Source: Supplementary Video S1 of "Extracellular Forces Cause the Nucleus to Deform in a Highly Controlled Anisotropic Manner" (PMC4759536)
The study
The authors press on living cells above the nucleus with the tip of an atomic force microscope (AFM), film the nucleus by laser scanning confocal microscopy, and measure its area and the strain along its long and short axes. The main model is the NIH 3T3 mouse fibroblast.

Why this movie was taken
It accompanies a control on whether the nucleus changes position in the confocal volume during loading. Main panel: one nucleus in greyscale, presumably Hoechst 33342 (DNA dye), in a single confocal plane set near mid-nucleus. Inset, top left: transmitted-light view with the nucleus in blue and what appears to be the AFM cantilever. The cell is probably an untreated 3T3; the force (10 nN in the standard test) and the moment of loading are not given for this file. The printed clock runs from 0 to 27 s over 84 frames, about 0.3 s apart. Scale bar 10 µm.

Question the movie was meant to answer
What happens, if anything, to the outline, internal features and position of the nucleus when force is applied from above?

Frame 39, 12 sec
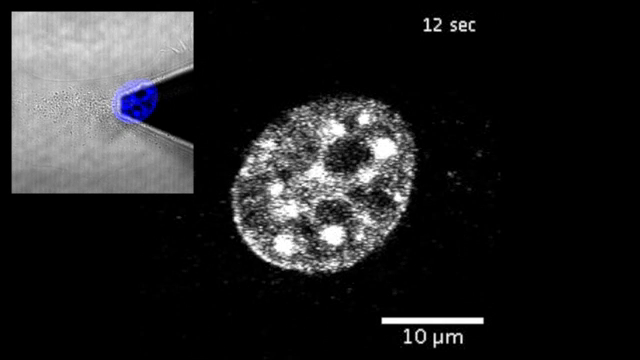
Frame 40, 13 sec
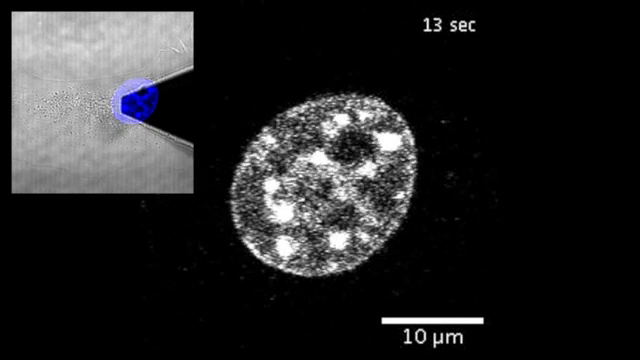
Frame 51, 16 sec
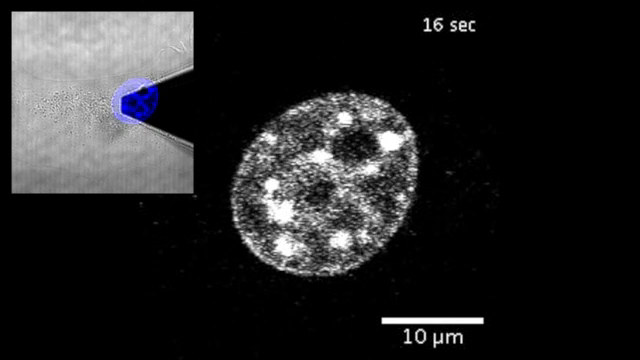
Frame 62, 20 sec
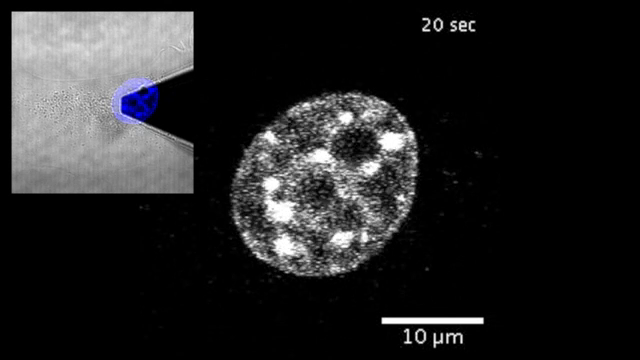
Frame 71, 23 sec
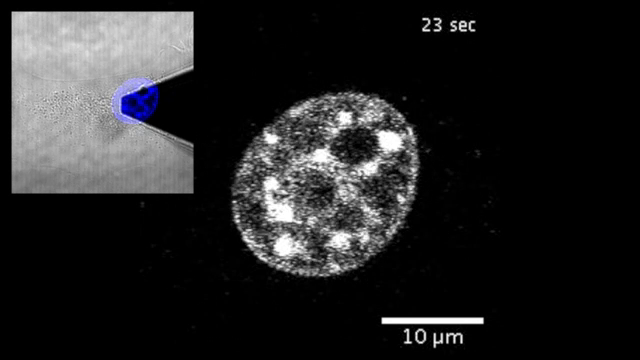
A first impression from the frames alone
Interior chromatin is strained several times more than the outline reports. Seen: gaps between chromocenters across the middle of the nucleus grow by about 30 to 50% and some foci move over 1 µm in one frame, while the axes change by only 2 to 4%. The small focus on the right rim and the upper-left focus move only a few tenths of a micrometre, roughly with the envelope. Inference: strain is concentrated near the tip and dies out toward the lamina, so outline area or axis strain underestimates what chromatin and genes near the indenter experience. Foci entering or leaving the plane could inflate some distances.

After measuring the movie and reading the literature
Pressed nucleus: inside shifts more than its outline
In one mouse cell pressed once with a fine tip, 9 to 10 of 11 tracked DNA clumps moved outward further than the nearby nuclear edge, but the optical slice changed at the same moment, so how strongly the DNA itself was stretched is not settled.

The decisive test, following the same foci in 3D, cannot be run: there is one plane, one nucleus, one load and one release. One test that could be run went against the claim: displacement does not decline with distance from the fitted push centre (rho -0.06).

What is seen is still clear. Between frames 39 and 40 the outline gains 5-6.5% in area. In the same frame eleven chromocentres jump by 0.2-1.4 µm, against 0.03-0.17 µm in unloaded steps, and jump back at release. They move outward from a point about 3 µm behind the lever edge (92% radial, p<0.002; the tip itself is not visible). Compared with the rim on the same ray, 9-10 of 11 foci go further, and 9 of 11 do so even when measured from the nuclear centroid, which was not fitted to them. Focus D falls short and the right-rim focus G simply keeps pace.

The reader's sizes are high. One of 55 gaps grows by more than 30% at the step and three by 20-30%; the median is 8.5%, and five shrink. Only two foci pass 1 µm.

Displacement is not yet strain. Averaged over the six outer foci, area grows 11-13%, about twice the outline. Locally it is patchy: 7 of 12 triangles exceed the outline, two shrink, and away from foci J, C and E the values are 6, 8 and 12%. The largest values, near +42% for the inner five, sit where the slice itself changes: a dark body appears and the lower nucleolus fills in, both undone at release. New material in the plane may supply much of that excess.

Cause is untested. Motion increases with depth below the rim (rho 0.68), but a squeezed body of fixed volume would also spread most where it thins most. No lamin or gene-level conclusion follows.

The source paper shows the effect in Fig. S1b,c and says that small sub-nuclear components move, without measuring it. Figs 1-6 and S2 give outline measures only. Its control rests on stationary nucleoli; here the large nucleolus shifts about 1 µm and the central section changes, so the control is weaker than stated.

The nearest paper opened moves chromatin more than 1 µm by heat under an unaffected outline. What is left as new is small: a per-focus comparison with the rim under an AFM tip, in one nucleus. Two intranuclear-strain papers could not be opened. Fast 3D stacks would decide it.

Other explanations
(1) The section cuts different material under load (vertical motion, tilted or replaced foci). For: dark body appears and lower nucleolus fills in within one frame, both reversed at release; L dims 251 -> 205 over the hold; excess is greatest there. Against as sole cause: outward order across 11 foci (p <0.002) and +14% area without J, C, E. It contributes, about 90%; explains the whole excess, about 30%. (2) Uniform stretch. Against: 10 of 11 foci exceed it (9 of 11 from the centroid); affine residuals 3.0-4.8 px v 0.3-0.5 px null. About 5%. (3) Drift or scan jump. Against: outward, not common, directions; centroid shift <1 px at frame 40. About 2%. (4) Bleaching or threshold. Grey falls slowly, no jump at frame 40; rim test holds over three thresholds. About 2%. (5) Outline strain understated by blur. Threshold range 5.1-6.5% against 11-13% for outer foci, though some local triangles are no higher than the outline. About 10%.

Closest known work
Nearest opened: PMC10786458 (passages): local heating displaces chromatin >1 µm with nuclear area and lamina shape unaffected; PIV strain maps; highly reversible in seconds. Same: interior motion that the outline does not report, reversal. Differs: heat, no indenter. PMC7524734 (passages): magnetic bead on the cell surface; modelled chromatin-domain strain about 5-25%, described as comparable with live data. Differs: bead, one locus, no outline comparison. PMC5784156 (passages): AFM with side-view imaging of nuclear deformation; no chromatin-versus-outline comparison in what I read. PMC7234992 (one passage): AFM plus volumetric light sheet, a suitable tool. PMC12372515 (one passage): review, mechanics vary within a nucleus. Not opened: Ghosh 2019 and Henderson 2013, cited within those papers and by title directly on intranuclear strain; guessed ids unavailable, so priority is not excluded. LEFT AS NEW: only the per-focus comparison with the rim under an AFM tip in 11 foci of one nucleus, and the conflict with this paper's control.

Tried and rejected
Tip-distance decay: tested, not found (rho -0.06). General excess strain: local triangles only 7 of 12. Two sliver triangles (0.5 and 1.7 µm2) invert and were left out as ill-conditioned. Uniform affine warp: correlation only 0.51 -> 0.72. Focus brightness as depth gauge: saturated. Focus L left out of fits because it dims; including it adds five shrinking pairs, 10 of 66. Centre fitted to the same foci is circular for outwardness, so repeated from the nuclear centroid (9 of 11) and by permutation. First fit script crashed, redone in a check. Searches 15, 27, 29 did not return the intranuclear-strain papers.

